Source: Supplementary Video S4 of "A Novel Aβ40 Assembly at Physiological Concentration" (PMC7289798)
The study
The authors add dye-labelled amyloid-β 1-40 peptide (Aβ) to lipid membranes on glass and use fluorescence microscopy and AFM to examine how the peptide binds and aggregates. The system is cell-free.

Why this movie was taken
It belongs to the super-resolution experiments, which ask whether surface-bound peptide exchanges with peptide in solution. The membrane is DLPC, a 12-carbon-chain lipid used as a model of thinned, damaged membrane. Aβ carries HiLyte Fluor 647 (far-red; the green is presumably false colour) and was used at 100 nM, with imaging after about 2 h of incubation. Signal comes from peptide at or near the surface, in TIRF mode (640 nm excitation, 100x objective). Single panel. Exposure was 15 ms, with 10,000 frames in the full recording; this file has 500, and it is unclear how they were selected, whether they are raw or processed, and whether they were taken before or after a photobleaching step. No clock or scale bar is visible in the frames supplied.

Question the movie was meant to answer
Where does fluorescent Aβ signal appear on the membrane, and does it change over time?

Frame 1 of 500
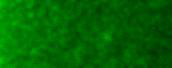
The system is cell-free: a DLPC bilayer on glass with dye-labelled Aβ1-40 that has had about two hours to settle onto it. DLPC's 12-carbon chains make a thin bilayer, fluid at room temperature, standing in for damaged neuronal membrane. In other work, Aβ, an amphipathic peptide, adsorbs at the lipid headgroups or inserts partway; crowded peptides can then associate into oligomers and, through β-sheet stacking, fibrils. Thin membranes may expose more hydrophobic core and so alter binding. At 100 nM, peptide remaining in solution could replace molecules that leave the surface, and the recording probes that exchange: a lasting spot would suggest stable attachment, while brief flashes could mean arrival and departure, although dye blinking or bleaching can look the same.

At this moment labelled Aβ gives a diffuse signal across the field, with a few slightly brighter, roughly diffraction-sized spots and no fibrils or large plaques. Much of the peptide is probably spread as monomers or small oligomers too dense to resolve, on the membrane or in solution just above it, and the faint spots may be small clusters or chance overlaps. The broad fall in signal from one side to the other could be uneven TIRF illumination, so it does not establish a gradient in binding. One frame cannot show exchange.

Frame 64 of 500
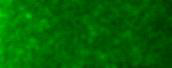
Labelled Aβ keeps returning to two closed loops. A single frame hardly shows them, but the signal added up over frames 1–64 outlines a larger loop on the brightly lit side, about six spot widths across, and a smaller one, under two spot widths, on the dimmer side. About two thirds of the distinct spots fall on them, although they fill about a tenth of the field and few spots lie just beside them, so illumination cannot explain it. The authors' legend says peptide deposits on membrane-patch edges, so these are probably patch rims. Loosely packed lipid there may bind peptide: in other work Aβ40 favours membranes with packing defects (PMC10148160).

Individual signals are brief. Peptide at frame 64 sits on the larger loop, near a spot seen at the start; it is gone at 65 and back at 67, which fits a site revisited, or a blinking dye. A brighter flash off the loops at 59 lasts one exposure; a lipid-bound molecule diffusing at 2–3 µm²/s (lipid dye, PMC4704007) would move about a micrometre in ten. Nothing accumulates.

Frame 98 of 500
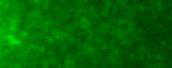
Labelled Aβ still shows no net build-up, while its local bright signals keep turning over. The patch at frame 98 lies on the larger loop and is stretched along it. It could be two neighbouring peptides on the rim, one peptide sliding along it, or a small oligomer carrying several dyes, though compression makes its shape unreliable. Its sudden appearance fits arrival from solution better than gradual growth in place, but lateral drift or a dye switching on would look the same.

Peptide off the loops gives stronger flashes in this interval: one on the dimmer side at 68 is gone by 69, and another at the bright edge of the field appears at 90. A compact spot lasting one exposure is probably a molecule or small oligomer touching the surface and leaving. More than half the distinct spots again fall on the two loops, so the loops are favoured sites that peptide visits, rather than one lucky cluster.

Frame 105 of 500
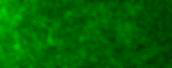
Labelled Aβ does not stay in the bright patch of frame 98: it is gone by the next frame, so a stable oligomer carrying several dyes is less likely there. Yet peptide returns to the same stretch of the larger loop, with a spot at 103 at one end of the old patch and another within a fraction of a spot's width at 105, and only weak signal at 104. One peptide held with a blinking dye, or successive molecules binding to the same piece of rim, would both do this.

All six distinct spots in these frames lie on the larger loop, including a pair on its inner, dimmer side at 100 and 105 that nearly coincide. A loop that fills about a fourteenth of the field would not collect them by chance. Peptide therefore turns over quickly at each point while the rim as a whole stays favoured. The haze is level and nothing grows; whether solution supplies the replacements remains unresolved.

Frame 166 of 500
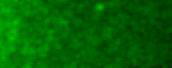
Labelled Aβ holds on the larger loop for several exposures at a time. The elongated spot at frame 115 is present from 113, and a compact one at the loop's inner corner shows at 156, 157, 159 and 161, weaker between, shifting by about half a spot's width. That is about 45 and 90 ms if the frames are consecutive, longer than a peptide gliding freely on fluid DLPC should stay put, so peptide is probably bound at the rim, with its dye blinking or a successor replacing it. None of these signals becomes a plaque or fibril, and the haze stays level.

The new spot at 166 is different. It is compact, stands out off both loops in a dimmer region, and was not there at 165. Aβ free in solution would travel micrometres in 15 ms and blur, so one peptide or a small oligomer was held at the surface long enough to register. Arrival from solution, lateral drift and dye switching remain indistinguishable.

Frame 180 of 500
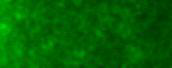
Labelled Aβ keeps turning over near the DLPC surface without net build-up. The compact spot of frame 166 is gone at 167, so off the loops that peptide or small oligomer was held for about one exposure, or its dye went dark.

On the larger loop, peptide gives a bright spot on the outer side at frame 176, the strongest of this interval, which is gone at 177. At 178 an elongated signal lies further along the same side, more than a spot's width away, and at 180 another lies further round. One molecule sliding along the rim could do this, but successive molecules landing at different points are at least as likely, because spots also appear on the far side of the loop at 171–172. About half the distinct spots lie on the two loops. The haze stays about level and no spot grows into an aggregate; exchange with solution remains plausible but unproven.

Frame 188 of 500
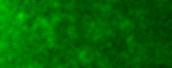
Labelled Aβ now shows the longest hold so far away from the loops. Below the centre of the field, peptide gives a spot in frames 180–183 and 185, is weak at 184 and 186–187, and is distinct again at 188, shifting by less than a spot's width. If the frames are consecutive, a peptide gliding freely on a fluid bilayer would probably wander further in about 120 ms, so a pinned peptide or small oligomer with a flickering dye, or repeated binding at a bilayer defect, fits better. Peptide also appeared there at 173, which favours a fixed site.

The loops stay active. The briefer spot on the dimmer side at 184, gone by 185, lies on the smaller loop, and the signal recurring near the bright edge at 185–188 lies on the larger one. The curved patch at 188 follows the larger loop's inner side, so it is peptide spread along that rim and not a fibril. The haze stays about level, with no visible aggregate growth.

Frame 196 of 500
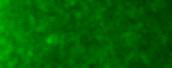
Labelled Aβ still shows brief flashes, but some places light up repeatedly. The spot below the centre, which seemed held at frame 188, reappears at 191, more weakly at 192 and 195, and has no clear counterpart at 193 or 196, so its signal is intermittent.

The brightest spot now lies on the inner side of the larger loop. Peptide gives spots along this stretch at 193, 194, 195 and 196, in positions that shift by up to about a spot's width but stay on the loop. One peptide diffusing along the rim, or several molecules binding to the same stretch in turn, fits this better than one rigidly fixed oligomer or chance flashes in the haze. The smaller loop also gives spots at 190 and 192, on opposite sides.

A broad flare at the bright edge of the field at 193 is gone by 195, too brief for aggregate growth. The haze stays about level; rebinding from solution and dye blinking remain indistinguishable.

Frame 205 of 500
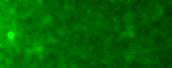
Labelled Aβ at frame 205 gives an intense, compact spot on the outer side of the larger loop. Signal at that place is only weak at 203 and 204, so it sharpened within one frame, about 15 ms if they are consecutive. That is too fast for an aggregate to assemble monomer by monomer at 100 nM. A preformed oligomer carrying several dyes probably landed or drifted in, or one peptide stopped moving long enough to concentrate its light; a dye switching on is also possible. Its persistence will help separate these.

Peptide at frame 196's spot on the loop's inner side fades into weak signal by 200. Two other bright flashes, just outside the larger loop at 200 and off the loops at 204, each last one exposure, so they were brief landings. On the dimmer side, the patches at 201, 202 and 205 lie on the smaller loop, as expected for peptide visiting its rim. The haze stays about level, with no sign of net accumulation.

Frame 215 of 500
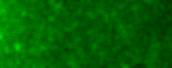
Labelled Aβ in the intense spot of frame 205 stayed at one point of the larger loop, dimming as it did so. It loses about 40% of its brightness by 206, weakens a little more by 207 and 208 without moving by more than a small fraction of a spot's width, and has merged into the haze by 210. If the frames are consecutive, that is a hold of roughly 60–75 ms. A fixed position with falling signal fits an oligomer losing some dyes to bleaching or blinking before it leaves or goes dark, or a succession of peptides at one point on the rim. Free gliding on fluid DLPC fits less well.

A compact new spot at 215 lies further round the same loop. Peptide gave weaker patches close by at 207 and 212, but none is distinct at 208, 210 or 214, so this is a repeatedly visited stretch of rim, not a growing deposit. The haze stays about level, and turnover continues without visible aggregation.

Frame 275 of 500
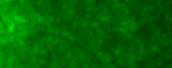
Labelled Aβ produces the clearest held molecule so far, off the loops in a dimmer area nearer the centre. It appears weakly at frame 225, is bright from 226, wobbles by less than half a spot's width through 232 while dimming unevenly, steps about one spot width away at 233 and is gone at 234: about 135 ms if the frames are consecutive. This was probably a small oligomer carrying several dyes, or one bright peptide, pinned on the DLPC and then released or bleached. It did not grow or seed an aggregate. Other strong flashes off the loops, at 241 and 260, last one exposure.

Half the distinct spots still fall on the loops. Those at 255 and 265 lie at separate points on the larger one and reappear there at 259 and before, at 262. The elongated spot at 275 lies on its outer side.

The haze has now faded by about 2% from the start, probably slow bleaching, while flashes have not become obviously rarer. Fresh peptide from solution or dye recovery would explain that.

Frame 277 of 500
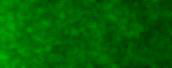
Labelled Aβ does not hold on at the bright edge: the elongated spot of frame 275 and the broader patch beside it are both gone by 276, about 15 ms later if the frames are consecutive. That weakens the idea of a small oligomer attached there, and neither signal was the start of an aggregate. Mobile peptides whose light overlapped for one exposure fit better, though rapid release or dye blinking would look the same.

At 276, peptide gives a compact, isolated spot in a dimmer area between the bright edge and the centre, and it too is gone at 277. One peptide or small oligomer probably paused on the DLPC for about one exposure, a shorter hold than that of frame 205's spot. Fainter signals nearer the bright edge recur within about a spot's width from 276 to 277, which could be slowly moving peptide but is close to the noise. The haze stays about level, so turnover continues without visible build-up.

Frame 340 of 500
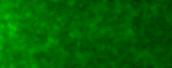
Labelled Aβ keeps visiting the loops without net build-up. On the larger loop, peptide holds at one point through frames 299–303 and on its inner side through 313–316, about 75 and 60 ms if the frames are consecutive. The place showing signal at both 309 and 319 also lies on this loop, but it is empty from 310 to 316, so those are separate visits, or one dye that stayed dark for about 100 ms. At 340 the elongated patch lies on the loop's outer side, where signal came and went at 334 and 338 and is gone at 341; it is peptide spread along the rim, or a small oligomer held briefly.

Off the loops, peptide gives two of the strongest flashes so far, on the dimmer side at 317 and just outside the larger loop at 326. Each lasts one exposure. So the brightest arrivals here do not stay, while weaker ones at the rim do, which suggests the rim itself holds peptide. The haze stays about level.

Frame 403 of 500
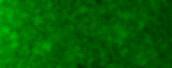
Labelled Aβ is still turning over near the DLPC without building an aggregate. Few distinct spots stand out at frame 382, yet peptide flashes again at 393 and 403, so that lull is not evidence of depletion. The patch and streaks near the bright edge at 340, 351 and 361 follow the larger loop, so they are peptide scattered along the rim and not fibrils; all are weak by 382.

The spots inward from the bright edge at 340, 351 and 361 lie on that loop's inner side, within about a spot's width of one another. Between them the place is often empty, at 342 and 353–356 for example, and it flashes again at 360–361 and 375, so these are repeated visits or a dye with long dark spells. Peptide at 393 lies elsewhere on the same loop, and at 403 further along its inner side. The smaller loop also gives spots at 359, 369 and 381. Continued visits to the same rims with a nearly steady haze fit exchange with solution but do not prove it.

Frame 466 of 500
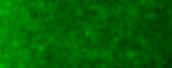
Labelled Aβ gives its most conspicuous flash yet at frame 435: a compact, round spot off the loops, on the dimmer side, with nothing comparable there at 434 or 436. The peptide was therefore visible for one exposure, about 15 ms. Its width matches that of spots that last several frames, so it barely moved during that exposure, and the brightness suggests a small preformed oligomer carrying several dyes, though one bright dye held still could also do this. It probably touched the DLPC and left or went dark, and it did not seed an aggregate.

The larger loop stays busy: more than half the distinct spots in this interval fall on it, including three different points at 436–437. The elongated signal at 413 and the faint spot at 466 lie on its lower, inner stretch, where spots have recurred. A spot off the loops at 466 is isolated. The haze is roughly level, so turnover continues without net build-up.

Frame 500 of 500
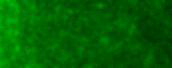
Labelled Aβ ends the recording as it began, visiting the same two loops without building a lasting aggregate. What looks like the liveliest place near the bright edge is the larger loop: the sharp spot at frame 472, the patches and second spot at 477, and the strong flare at 494 all lie on it. At 474–475 peptide also holds for two exposures at the loop's inner corner. By 489 only a faint arc of the loop remains, and at 500 only a weak spot on it.

In dimmer areas, peptide gives a rounded spot near the centre at 500, off the loops, so new flashes still occur. Across the movie, about 7.5 s if the frames are consecutive, spots on the loops come about as often at the end as at the start, while the diffuse signal falls by about 3%, probably from slow bleaching. Fresh peptide from solution would keep the spots coming, but blinking could contribute. The movie is too short to rule out slow aggregation.

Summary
This cell-free system is a DLPC membrane on glass with 100 nM labelled Aβ1-40, about two hours after mixing. Aβ gives a diffuse haze, probably mobile monomer or small oligomer on the membrane and in solution just above it; a spot stands out when peptide pauses or several dyes coincide. Times assume consecutive 15 ms frames (7.5 s in total).

Spots concentrate on two fixed closed loops, visible from the first 64 frames (1 s) when frames are added up: a larger one on the brightly lit side, about six spot widths across, and a smaller one, under two. Peptide holds there for several exposures at 113-115, 156-161 (2.3-2.4 s), 205-208 (3.1 s), 299-303 (4.5 s) and 313-316. Off the loops, a site below the centre flickers over 180-195 (2.7-2.9 s), and one bright particle is held over 225-233 (3.4-3.5 s) before vanishing. The other strongest off-loop flashes (59, 68, 166, 241, 260, 317, 326, 435) last one exposure. No spot grows into a plaque or fibril. The haze falls by about 3%.

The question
Answered for place, partly for change. Aβ signal covers the field as haze, but about 62% of the distinct spots lie on the loops, which take up about 10% of the area. Spot density is roughly 31 per unit area on the larger loop against 3-4 just beside it, and the smaller loop lies in dim light, so illumination is not the cause. The authors' legend says peptide deposits on membrane-patch edges; the movie itself has no membrane label to confirm what the loops are. Over time, individual spots come and go within one to about nine exposures, while the loops keep their place and are visited about as often at the end as at the start. This fits exchange with solution but does not prove it, because dye blinking and movement along the rim could give the same turnover. There is no net accumulation: the haze and the loops' excess signal over their surroundings both decline slightly.

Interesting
1. The loops hold peptide longer than the rest of the surface. Among the brightest spots, about half of those on the loops have signal in the frame before or after; apart from the particle at 225-233, none of the brightest off the loops does. Rim lipids may be loosely packed: in other work the peptide Pep-1 attacks patch boundaries first (PMC12735085), and Aβ40 prefers membranes with packing defects (PMC10148160). Moderate confidence in the difference, low in the cause. Test: label the lipid, map patch edges by AFM, and compare dwell times at edges and in interiors after washing out free peptide.

2. Spots differ in brightness, and those at 225-233, 317 and 435 are far stronger than most. Small oligomers may coexist with monomers. Low to moderate confidence, since pausing also affects brightness. Test: count bleaching steps, calibrated against single dyes under even illumination.

3. Loop spots recur while the haze and the loops' steady excess fade slowly. Either solution replaces bleached peptide or dark dyes recover. Low confidence over 7.5 s. Test: measure recurrence at several laser powers, with and without free peptide, and with immobilised dye as a blinking control.

